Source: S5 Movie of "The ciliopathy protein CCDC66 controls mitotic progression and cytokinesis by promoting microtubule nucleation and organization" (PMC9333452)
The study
The authors deplete CCDC66, a microtubule-associated protein found at centrosomes, from cultured human cells with siRNA, and test what it does in mitosis and cytokinesis.

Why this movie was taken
It belongs to a live-imaging set in which individual dividing cells were followed and their fates scored, with control siRNA cells filmed in another movie. Here, human osteosarcoma U2OS cells stably expressing mCherry-H2B (red, marks chromosomes) were transfected with CCDC66 siRNA; imaging began about 48 h later. The grey image looks like transmitted light, though the paper does not say so. Single panel, Leica SP8 confocal, 20× objective, 37°C, one frame every 6 min. The caption says 16 h of imaging and the main text 12 h; this file has 102 frames, about 10 h at that interval. No clock is visible in the two frames checked. Scale bar 5 µm according to the caption. The asterisk marks the cell to follow.

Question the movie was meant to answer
What happens to the marked CCDC66-depleted cell over the recording, judged from its chromosomes and outline?

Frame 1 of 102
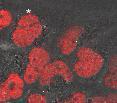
These are U2OS cells, human osteosarcoma cells with unstable genomes, whose chromatin is reported by mCherry-H2B. In a normal division, chromatin condenses, the cell rounds up, and centrosomes help build a bipolar spindle. The checkpoint holds anaphase until kinetochores are attached to microtubules, then the sisters separate, and the central spindle helps guide the cleavage furrow and later abscission. CCDC66 binds microtubules and sits at centrosomes, so its loss could plausibly disturb spindle assembly, alignment, segregation or cytokinesis. The marked cell's chromosomes and outline should show which step, if any, goes wrong.

At the start, about two days after siRNA, the marked cell appears to be in interphase: its chromatin is spread through a broad nuclear area, with no compact plate or separating masses. That area is split by clefts into lobes, so it is either one lobed nucleus, several nuclei in one cell, or overlapping neighbours; the cell borders are too faint to decide. Nearby nuclei are also in interphase, some with dark holes that are probably nucleoli, and several are notched, curved or lobed. Such shapes could be left by earlier faulty divisions during depletion, but U2OS nuclei are often irregular anyway, so this frame alone cannot assign them to CCDC66 loss.

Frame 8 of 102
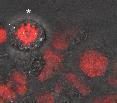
The marked cell has entered mitosis and reached a prometaphase-like state within about 40 minutes. By about 12 minutes its chromatin was a coarse horseshoe around a chromatin-free bay, probably where centrosomes and their microtubules pressed into the nucleus. By about 18 minutes the H2B signal was already a ring of condensed chromosomes in a rounding cell, and by 24 minutes a compact, bright rosette, so nuclear envelope breakdown probably fell between about 12 and 18 minutes, although the envelope is unlabelled. All the lobes condensed into one mass within a single round cell, which makes overlapping neighbours unlikely; one lobed nucleus is the simplest reading, since the cleft was already gone by 6 minutes, but two nuclei sharing one cell would also condense together.

The rosette has since persisted for about 18 minutes, with chromosome arms pointing outward and a small central gap that narrowed and reopened. Microtubules probably hold the centromeres inward while the arms are pushed out. This could be a normal ring or plate seen along the spindle axis, or chromosomes around a monopolar spindle; without spindle poles the two cannot be separated. No anaphase has occurred, but this is too early to call a delay. The clearly visible neighbours remain in interphase.

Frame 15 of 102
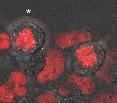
The marked cell is still in mitosis about an hour after its chromosomes first formed a rosette, without aligning them on a clear plate or starting anaphase. The rosette's central gap has closed, and the chromosomes have shifted from a spiky star to an uneven, roughly triangular mass. They are therefore still being moved or the spindle is turning, probably while the checkpoint holds anaphase. A tilted plate, a spindle that cannot align its chromosomes, or a three-poled spindle could each give this shape; the poles are unlabelled. In the control siRNA cell filmed for this set, the sisters separated about 24 minutes after condensed chromosomes first appeared, and a CCDC66-depleted cell that divided normally took about 48 minutes, so a delay now looks likely.

A neighbour has entered mitosis: its H2B texture coarsened, then between about 60 and 72 minutes its large nucleus gave way to compact chromosomes as the cell rounded up. Its envelope probably broke down then. It can serve as a timing comparison, but not as a control, since it received the same siRNA.

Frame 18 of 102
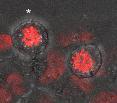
The marked cell is still held in mitosis, now nearly 80 minutes after its rosette first formed, with its chromosomes condensed, its outline round and no sister masses separating. The three-cornered mass broadened into a block and is now a lobed rosette with small central gaps. That weakens the idea of a fixed three-armed plate and fits chromosomes still being moved, or a turning spindle. The flat interphase nuclei have dimmed together, probably because focus has risen, so part of the change may be a different slice through the chromosomes.

The mitotic neighbour has also formed a spiky rosette around a small gap, at least 30 minutes after its probable envelope breakdown. Spindles in adherent cells usually lie parallel to the substrate and give a bar-like plate. Two rosettes instead suggest tilted or monopolar spindles, or chromosomes not yet aligned. CCDC66 loss could cause any of these, but the neighbour is not yet clearly late.

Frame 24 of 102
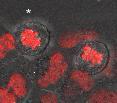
The marked cell remains in mitosis nearly two hours after its rosette formed, so its delay is now clear; its chromosomes are still one condensed mass and its outline is round, with no sister separation or furrow. The mass keeps changing between triangular, lobed and blocky forms and is now a broad, notched slab. The chromosomes are therefore still shifting or the spindle is turning, and the checkpoint is probably still active because some kinetochores lack stable attachment.

The mitotic neighbour kept a rounded disc for most of this interval, which became notched and then, within six minutes, a narrower, lumpy bar. This fits a bipolar spindle whose plate has tipped toward edge-on, or late gathering of chromosomes, and makes a monopolar spindle less likely there. Focus also shifted, but a similar earlier shift left the disc round. At over an hour since its probable envelope breakdown, this cell too now looks slow, consistent with CCDC66 loss impairing alignment or spindle orientation.

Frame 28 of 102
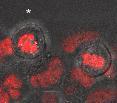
The marked cell remains arrested before anaphase, about 2 hours 20 minutes after its rosette formed, and its chromosomes are still being rearranged or its spindle turned. They gathered into an elongated slab, off-centre in the round cell, for about 12 minutes, then within six minutes became a rounder, open ring around a small gap. A metaphase plate tipping from nearly edge-on toward face-on would do this, as a mobile bipolar spindle might allow; in other cells, cortical dynein pulling on astral microtubules steadies the spindle, and CCDC66 loss may weaken this. One frame is thin evidence, however, because focus rises and falls about every 27 minutes throughout the recording, so chromosomes loosening from the plate, or a different slice through them, explain the ring equally well. A monopolar spindle is not excluded.

The mitotic neighbour's narrow bar did not last: its chromosomes broadened, then settled as a thick, slightly rotated block. It too shows no sister separation, at least 90 minutes after its probable envelope breakdown, so its delay is now more convincing.

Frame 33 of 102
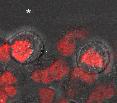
The marked cell is still arrested before anaphase, about 2 hours 50 minutes after its rosette formed, and its spindle has probably failed to hold its position. The open ring closed within six minutes. The chromosomes then became irregular, with a clump jutting from one side, and regathered into a compact, angular mass. Over the last 12–18 minutes that mass moved against the cortex beside the adjacent interphase nucleus, leaving wide cytoplasm opposite; its centre now lies more than a third of the cell's radius from the cell centre. Uneven cortical pulling on astral microtubules could do this, as could a monopolar or distorted spindle; the poles are unlabelled.

The mitotic neighbour's block of chromosomes has become a domed, roughly triangular mass, also without sister separation about two hours after its probable envelope breakdown. In neither cell has the chromatin decondensed or the outline flattened, so neither has slipped out of mitosis, and neither shows the fragmentation or blebbing of death.

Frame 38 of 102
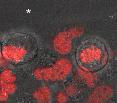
The marked cell remains arrested before anaphase, about 3 hours 18 minutes after its rosette formed, and its spindle is probably still turning. Its chromosomes narrowed into an upright oval, became an oblique, notched bar, and then lay almost crosswise as a broad slab, a swing approaching 90 degrees in about 18 minutes. The stepwise turn strengthens the case for a plate on a poorly anchored spindle, although redistributing chromosomes could mimic part of it. The mass is still off-centre, so any cortical pulling remains unbalanced.

The mitotic neighbour's triangular mass tightened into a two-lobed bar, with a cleft that looked almost like separating sisters. The lobes never moved apart and had merged into a block again by the end, so this was not anaphase. Its chromosomes probably reach a crude alignment but cannot keep it. At roughly two and a half hours in mitosis it shares the marked cell's arrest, consistent with checkpoint signalling from unstable attachments, though neither is directly visible.

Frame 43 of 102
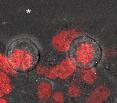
The marked cell is still arrested before anaphase, about 3 hours 50 minutes after its rosette formed, and has not kept its slab-like plate. Within six minutes the slab became a notched, heart-shaped mass; it then rounded up and is now a broad rosette split by narrow gaps. Those gaps are not sister separation, because the halves stay together. A plate turning face-on or chromosomes slipping out of alignment could do this. The mass still hugs the cortex on the side of the adjacent interphase nuclei, so the forces positioning the spindle probably remain unbalanced.

The mitotic neighbour, about three hours into mitosis, gives clearer evidence of turning: its block tilted into a narrow oblique bar over about 12 minutes, then swung upright and broadened into a ragged oval. The flat nuclei dimmed and recovered, so refocusing may explain some broadening, but not the steady rotation. This supports a mobile bipolar spindle, with poor anchoring after CCDC66 loss a plausible cause.

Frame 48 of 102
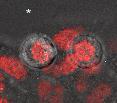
The marked cell is still held before anaphase, about 4 hours 20 minutes after its rosette formed, and it has now shifted bodily. Its chromosomes first gathered into a compact disc nearer the cell centre, so the cortical displacement was not permanent. Within about 12 minutes the whole round cell then moved roughly a third of its diameter away from the adjacent interphase nucleus and toward its mitotic neighbour. Rounded cells adhere weakly, so neighbours may have pushed or pulled it. The disc became deeply notched on one side, then an irregular, smaller mass, as chromosomes loosened or the slice through them changed; its H2B signal dimmed with focus, as the neighbour's has more slightly. The cytoplasm looks brighter and more granular and the outline is slightly pointed, but the neighbour's cytoplasm has brightened too and the point is in one frame, so these are weak evidence of damage. There is no blebbing, fragmentation or sister separation.

The mitotic neighbour, about three and a half hours in, lost its oval and formed a broad rosette with small gaps, so its chromosomes are again turning face-on or loosening from alignment.

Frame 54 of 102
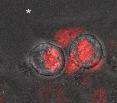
The marked cell is still arrested before anaphase, about 4 hours 54 minutes after its rosette formed, and it shows no sign of dying. Its outline is round, and no blebbing or chromatin fragmentation has appeared. Its chromosomes briefly formed a notched C, held as an oblique, ragged band for about 18 minutes, then broadened into a lumpy slab. The spindle is probably still gathering them into a crude plate that it cannot stabilise, although a focus shift may explain part of the last broadening. The whole cell has kept moving toward its mitotic neighbour, closing most of the gap, and its chromosomes again lie nearer the cortex on that side. Rounded cells adhere weakly, so it may have been pushed or pulled.

The neighbour, over four hours into mitosis, turned its broad disc into an oval, then a triangle, then a narrower upright oval. No sisters separated, which again fits a mobile spindle or incomplete alignment.

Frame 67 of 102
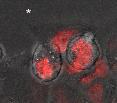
The marked cell is still in mitosis about 6 hours 10 minutes after its rosette formed, and possible signs of stress have appeared. Its chromosomes lost their broad slab, rounded up, then drew into a smaller, dense mass pressed toward one end of the cell. Over the last half hour or so the round cell narrowed into an oval, and bright granules, probably vesicles, gathered in the cytoplasm beside the chromatin. Water loss and chromatin compaction early in apoptosis could do this, as could pressure from neighbours or a plate seen edge-on. There is no sister separation, fragmentation or clear blebbing.

The mitotic neighbour, about five and a half hours in, first gathered its chromosomes into a narrow bar that swung by about 40 degrees in 12 minutes, which again fits a plate on a mobile spindle. The elongated nucleus of a flat interphase cell then came to lie beneath it. At first the two are distinct, the bar near one edge and the nucleus entering from the other; once they overlap, the combined H2B looks branched, then split, then broad and curved. That spread therefore says nothing secure about anaphase, scattering or slippage. A small protrusion has appeared at the cell's edge while its outline remains round.

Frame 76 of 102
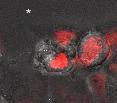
The marked cell now appears to be dying in mitosis, about 7 hours after its rosette formed and without ever separating its sisters. For the first 24 minutes or so it stayed an intact oval with its chromatin in a compact ball at one end. Small blebs then appeared at that end, a larger one bulged beside the chromatin, others followed at a different edge, and within the last six minutes the outline broke into granular lobes while the chromatin became a dense wedge. This strongly suggests apoptosis: in other cells, the survival protein Mcl-1 is degraded over several hours of mitotic arrest (PMC6120658), and caspase-cut ROCK1 drives the contraction that pushes out blebs (PMC8087448). Caspases are not reported here, and violent blebbing during mitotic exit is not fully excluded, but no furrow or nuclear re-expansion supports it. The narrowing and granules seen before were therefore probably an early stage of death.

The neighbour lost its protrusion and did not bleb. Its H2B now looks like a broad, dim, smooth-edged oval, but the flat interphase nucleus still lies beneath the round cell and adds to that area, so this cannot be read as decondensation or slippage.

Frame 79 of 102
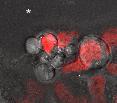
The marked cell is now breaking up into blebs, which makes apoptosis after failed mitosis, about 7 hours 24 minutes after its rosette formed, the best reading. Within 18 minutes its granular outline became a cluster of smooth, rounded lobes, most of them free of H2B. The lobes are not fixed: a large one bulged beside the chromatin and was gone from that place six minutes later, while others swelled at different edges. Such turnover suggests that actomyosin is still contracting and cytoplasm is being squeezed through weak points in the cortex, so the cell probably still has ATP and has not simply lysed. Its chromatin was pushed into one lobe, as a dense wedge with a paler cap. The cap may be less compacted chromatin or released H2B; there are no clearly separate chromatin fragments yet, and no paired nuclei.

The neighbour stays round and unblebbed. A flat nucleus now extends clearly from beneath it, confirming that two sources of H2B overlap there, so the smooth, even disc inside its outline still cannot be taken as decondensed chromatin, and the round outline argues against exit from mitosis.

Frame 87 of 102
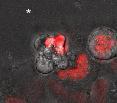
The marked cell has continued into apoptotic breakdown, about 8 hours 12 minutes after its rosette formed, and its chromatin is now dividing into unequal clumps. The dense wedge rounded into one block, then within 12 minutes became a curved band pushed into a protruding lobe; a compact ball with smaller pieces followed, and several lumps remain in different lobes. Caspase-driven DNA cutting and continued cortical squeezing would do this. The fainter part may include the flat interphase nucleus beside it, which the dying cell has come to overlap. The unequal, irregular pieces do not resemble sister sets. The large smooth blebs gave way to a tighter, granular cluster, so contraction is probably slowing, although the cell has not visibly lysed.

The neighbour has moved away, clear of the crescent-shaped interphase nucleus beneath it. With that overlap gone, its own chromatin proves to be a ragged clump covering little more than half the area of H2B seen within the cell an hour earlier. The cell is still round about seven and a half hours into mitosis, which favours continued arrest over slippage.

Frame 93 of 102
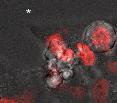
The marked cell's remains are coming apart into separate rounded bodies, about 8 hours 48 minutes after its rosette formed, which fits late apoptosis. Its chromatin lobes first bunched together, then a smooth ball pulled partly away, leaving an uneven chain; meanwhile the H2B-free lobes shrank into small spheres strung out from the chromatin. Continued contraction, as caspases dismantle the cytoskeleton and adhesions, would do this. The diffuse H2B patch at the far end may be a flat nucleus underneath, since a thin cell edge now extends from there, so it cannot be counted as a fragment.

The crescent-shaped interphase nucleus narrowed into a dumbbell, then within six minutes pulled in to a rounded mass of little more than half its earlier area, away from the corpse and against the mitotic neighbour, and it is now a compact, mottled oval. Its cell has probably lost the spread shape that stretched the nucleus, through detachment, contraction or the start of death; no blebs are clear on it yet.

The mitotic neighbour stays round, its chromosomes shifting between a block and a ragged disc without sister separation, so arrest now approaches eight hours.

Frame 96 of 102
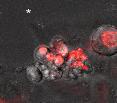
The marked cell's chromatin now shows as several rounded lumps, about 9 hours 6 minutes after its rosette formed. Its uneven chain bunched up, then a small ball drew apart and two smooth, dense balls and a ragged piece became distinct, as in late apoptotic nuclear fragmentation, although thin connections between them could be missed. Rounded H2B-free lobes still swell and change place within six minutes, so cytoplasm is probably still being squeezed about.

The adjacent cell with the oval interphase nucleus now seems to be dying too. Within six minutes its chromatin became a clumpy horseshoe among granular blebs, then broke into two masses and a ragged cluster. Without a prior mitotic rounding, this fits apoptosis from interphase, though debris overlaps it, and the contraction of its nucleus just before was probably the first step. The cause is unknown; CCDC66 loss, transfection or illumination stress could contribute.

The mitotic neighbour, past eight hours, pushed out a rounded bleb that was gone six minutes later. Its chromosomes remain condensed and unseparated, so this may be early stress, but not yet death.

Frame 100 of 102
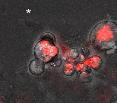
The marked cell's corpse has pulled back together about 9 hours 30 minutes after its rosette formed. Over about 12–18 minutes its chromatin balls regathered as one lumpy mass inside a smooth, rounded body, so they were probably lobes still joined by cytoplasm rather than separate bodies. Its many small H2B-free blebs gave way to a few larger ones, one now a granular sphere. Weakening contraction could let blebs merge and swell, possibly as the corpse moves toward secondary necrosis, but no membrane rupture is clear.

The adjacent dying cell is fragmenting further: its ragged chromatin briefly formed a curved clump with one piece apart, then several unequal lumps among rounded blebs, drawn away from the marked corpse. This strengthens the case for apoptosis there.

The mitotic neighbour, nearly nine hours in, distorted, rounded again, and now has lumpy protrusions at one edge. Its chromosomes are a compact, unseparated mass, so it may be starting to die, but its earlier bleb resolved.

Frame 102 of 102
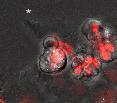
The marked cell's corpse is rounding up by taking its blebs back in, about 9 hours 42 minutes after its rosette formed. The granular H2B-free sphere broadened against the main body, then merged into it within 12 minutes, so it was still connected cytoplasm. Chromatin lies to one side, and one bleb remains. Membrane integrity is unmarked, so secondary necrosis stays unproven. The marked cell's fate is therefore about seven hours of mitosis without anaphase, then apoptosis-like death, consistent with CCDC66 loss but not proof of it without the control.

The mitotic neighbour, about nine hours in, has probably started dying too. Its chromosomes stretched obliquely, then within six minutes became a small lump in one rounded lobe, joined by a thin strand to a larger mass, beside granular blebs. Cortical contraction probably squeezed them apart; a distorted mitotic exit is possible, but such unequal masses argue against normal anaphase.

The adjacent dying cell's chromatin lumps regathered into a rounded cluster.

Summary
In dividing cells, microtubules bring chromosomes into alignment, and the spindle checkpoint delays anaphase until kinetochores attach stably. Cells held too long may slip out of mitosis or die. Here the marked U2OS cell began in interphase with a lobed nucleus, and its chromatin condensed into a ring by about 18 minutes and a rosette in a rounded cell by about 24. For nearly seven hours its H2B mass changed between rosettes, slabs and bars without separating sisters, probably because a mobile or faulty spindle could not satisfy the checkpoint. Blebbing began at about 7.1 hours and broke up the outline by 7.5 hours. The chromatin became lumpy from about 8.1 hours, then regathered as the corpse rounded up by 10.1 hours. A neighbour entered mitosis at about 60–72 minutes, also failed to divide, and was probably dying by 10 hours; its apparent chromatin spreading in between came from a flat nucleus lying beneath it. An adjacent, apparently interphase cell drew in its nucleus at about 9.0 hours and was blebbing by 9.3 hours. Spindles, checkpoint activity and caspases were unlabelled.

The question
The marked CCDC66-depleted cell enters mitosis, never reaches a visible anaphase or furrow, and dies by an apoptosis-like route after about seven hours. The movie answers its fate clearly: interphase in frame 1, rosette by about frame 5, condensed and unseparated chromosomes in frames 28 and 48, first blebs in frames 72–73, breakup by frame 76, lumpy chromatin among blebs in frame 87, and a rounded corpse in frame 102. For comparison, the control siRNA cell of this set separated its sisters about 24 minutes after condensed chromosomes appeared, and a depleted cell that divided normally took about 48 minutes. The movie answers the cause only partly. Unstable alignment or spindle anchoring fits the shifting chromosomes, but poles and kinetochores are unseen. Attribution to CCDC66 loss needs scored populations and rescue, since each movie shows few cells. Because the cell failed before anaphase, it cannot test cytokinesis.

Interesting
1. The chromosome masses repeatedly turned: about 75 degrees in 18 minutes in the marked cell (frames 35–38) and about 75 degrees in 30 minutes in the neighbour (frames 38–43). In another depleted cell of this set, a clear edge-on plate also swung and then loosened. Astral microtubules may anchor the spindle poorly after CCDC66 loss. Confidence is moderate, since focus cycles about every 27 minutes and chromosomes may rearrange, and no control arrested equally long was available. Three-dimensional imaging of tubulin, centrosomes and cortical dynein, with siRNA-resistant CCDC66 rescue, would test this.

2. Two cells in one field failed to divide and then blebbed after long arrests, about seven hours in the marked cell and nearly nine in the neighbour. In other work Mcl-1 is degraded over several hours of arrest and acts as an apoptotic timer (PMC6120658), so arrest length itself may set the time of death. Confidence is low from two cells, and light or transfection stress could contribute. A caspase reporter, Mcl-1 measurements and checkpoint inhibition would help.

3. An adjacent cell collapsed without visible mitotic rounding while lying beside the marked corpse (about frames 90–96). Its death could reflect earlier division damage, transfection or light stress, or an effect of the corpse. Confidence in death is fairly high, but in any link low. Control siRNA, unilluminated wells and longer lineage tracking would separate these.

